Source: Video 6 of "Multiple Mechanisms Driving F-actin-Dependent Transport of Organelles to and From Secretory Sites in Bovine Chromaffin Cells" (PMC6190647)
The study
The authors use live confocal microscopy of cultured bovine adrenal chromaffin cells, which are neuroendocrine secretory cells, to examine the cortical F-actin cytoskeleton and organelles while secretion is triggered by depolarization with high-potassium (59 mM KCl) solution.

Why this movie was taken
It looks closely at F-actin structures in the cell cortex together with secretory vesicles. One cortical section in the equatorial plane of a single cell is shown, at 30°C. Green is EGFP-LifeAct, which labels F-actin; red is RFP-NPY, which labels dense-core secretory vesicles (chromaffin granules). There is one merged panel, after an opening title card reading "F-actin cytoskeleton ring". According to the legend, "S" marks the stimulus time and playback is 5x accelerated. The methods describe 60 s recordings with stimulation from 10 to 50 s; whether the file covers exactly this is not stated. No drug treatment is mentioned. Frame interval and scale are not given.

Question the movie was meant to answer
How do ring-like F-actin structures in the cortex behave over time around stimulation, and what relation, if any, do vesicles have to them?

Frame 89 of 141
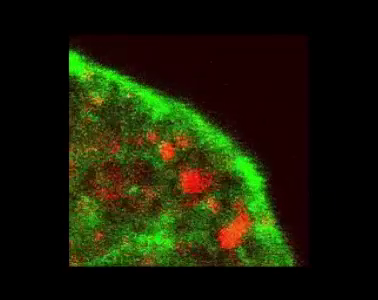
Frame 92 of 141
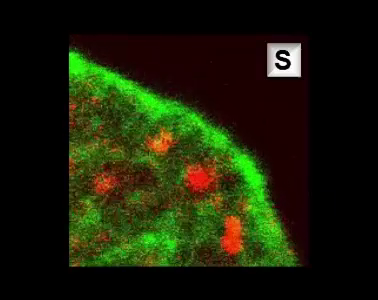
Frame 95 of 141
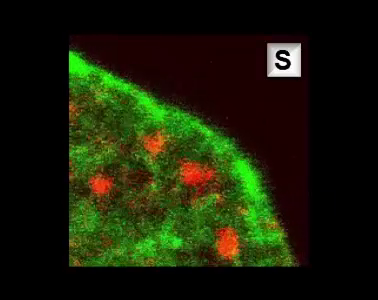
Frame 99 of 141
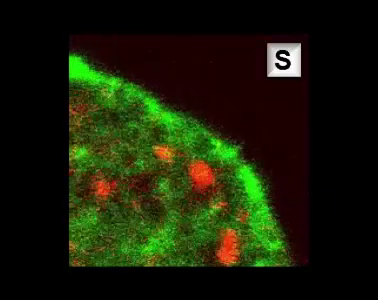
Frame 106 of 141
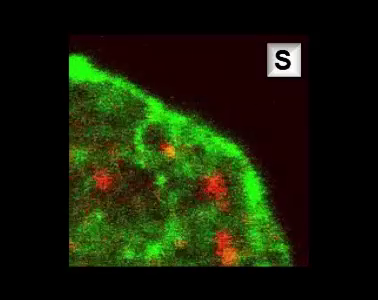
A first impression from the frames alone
NPY cluster shrinks as the actin-poor pocket opens on its cortex-facing side. Frames: about three small NPY bodies crowd into one broad patch (90-94). The patch then shrinks to one small spot (98-102), while a pocket poor in both markers opens between it and the cortex. The shrinkage and the opening overlap in time and place. The notes treat the pocket as a pre-existing organelle or endocytic vacuole. Known: compound or sequential fusion can leave an emptied, swollen granule membrane beneath the surface, and actin coats assemble on such cavities in other secretory cells. Inference: the pocket may be the emptied membrane of one or more clustered granules, with the 'linked' vesicle as the unreleased survivor. Against this, granules could simply have left the thin section or overlapped one another, and an organelle could have moved in beside them.

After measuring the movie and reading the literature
Granule signal fades beside a newly opened pocket
In one stimulated hormone-secreting cell, a cluster of labelled storage granules dims and moves aside over about ten seconds while a round unlabelled pocket opens between it and the cell edge and is then ringed by actin, but the movie cannot show whether the granules released their contents or only moved out of view.

The decisive tests, a release reporter, an extracellular dye, an organelle marker, z-stacks and more cells, do not exist for this file. What follows is one event in one cell, seen in one optical section.

Just before the stimulus mark, three small NPY-labelled bodies gather under the upper shoulder of the cortex, and by frames 92-95 they form one patch. Tracked as one object, its background-corrected signal falls from 79 (frame 91) and 64-69 (94-95) to 24-31 thousand units in 100-103, a 3-frame ratio of 0.43. Bleaching accounts for about 10% and saturation is negligible. The loss from this plane is real but gradual.

Over the same seconds a round pocket empty of both labels appears. It is at noise level until 95, marginal at 96 and clear from 97, and grows from about 0.3 to 0.6 µm by 102-103 (scale inferred). It opens on pixels the NPY patch had filled: red there falls from 166 to 36 and green from 101 to 38 between 94 and 102. The remaining body moves about 0.25 µm away. The actin rim rises only afterwards, and the hole then narrows. The reader's observation stands, with displacement added to shrinkage.

The emptied-granule reading is untested, and several measurements go against it. One of five comparison bodies lost more signal (to 0.22) without a ring and partly returned; the cluster's pre-stimulus signal was only 44-57 thousand and its track later recovered to 44-52. A second cavity beside the ring had no bright NPY body before it. Of two other NPY movies, Movie 7 shows a pocket and ring beside an NPY body, but its NPY loss rests on one frame; Movie 8 shows no ring. A bulk endocytic vacuole that displaced the granules fits at least as well; an incoming organelle or an actin-retraction cavity remains possible.

The source paper shows this very cell in Additional Figure 2: several bodies at 10 s, pocket at 20 s, ring at 30 s. It attributes new cavities to F-actin retraction and, in the passages read, does not report the NPY loss. The nearest opened work shows enlarging and shrinking fusion profiles with actin arriving later, and sequential compound fusion, in chromaffin cells. What is left as new is only the measured coincidence of NPY decline and pocket opening.

Conclusion: observation confirmed (n = 1); interpretation undecided; at most a new case of a known kind.

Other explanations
1. Bulk endocytic vacuole coated by actin, granules adjacent or pushed aside (~40%). For: size, timing, coat followed by narrowing (half radius 14 px at 103 to 9 px at 124), second cavity without NPY loss. Against: red had occupied the pocket site; no dye uptake shown.
2. Emptied compound or sequentially fused granules (~25%), evidence as above.
3. Unlabelled organelle (mitochondrion, endosome) moving into the section while granules drift out (~20%). For: dark round areas exist before stimulation, e.g. about (135,183); the paper reports organelles transported into new empty spaces; an NPY body fades and returns. Against: near-monotonic growth in place and a new actin rim.
4. Actin-retraction cavity without a membrane, the authors' view of new cavities (~15%). Against: round hole with a closed coat.
5. Bleaching, saturation or repeated frames: too small or absent to be the main cause.

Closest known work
Nearest opened: PMC5013665 (passages), bovine chromaffin cells: dye-filled Ω-profiles shrink, stay or enlarge; Lifeact rises in 15 of 37 shrinking profiles, 1.9 s after shrinking begins; actin rings around NPY vesicles were 'not consistently' seen. Same: actin arriving after a fusion cavity. Differs: fusion proved with dye; no 0.6 µm ring beside an NPY cluster.
PMC10761761 (review, opened in passages): enlarge fusion and sequential compound fusion in chromaffin cells; shown with membrane and dye labels, not LifeAct rings.
PMC6190647 (source, opened in parts): same event; pocket, ring and linked vesicle shown; NPY loss not measured.
Abstracts only: PMC4359923 and PMC3388092 (actin coats on fused vesicles in type II and acinar cells); PMC6895052 (granule-granule and granule-mitochondrion fusion under FTY-720).
Recalled, not found in searches, a lead only: acto-myosin II rings on activity-dependent bulk endosomes in neurosecretory cells (Gormal and colleagues, 2015); if as recalled, it would make the ring itself ordinary.
Left as new: only the measured coincidence of falling NPY with pocket opening, in one event.

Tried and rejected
A disc-sum null for NPY drops was discarded because tracks slid onto the neighbouring bright body; replaced by watershed tracking. The large drop of the reference body in a check was the body leaving its fixed window (tracked worst ratio 0.68). Bleaching, saturation and repeated frames were checked and rejected as main cause. Movie 7's 43k to 13k fall was not counted because it rests on one frame. Dark-disc fits before frame 96 are at noise level and were not counted as pocket.

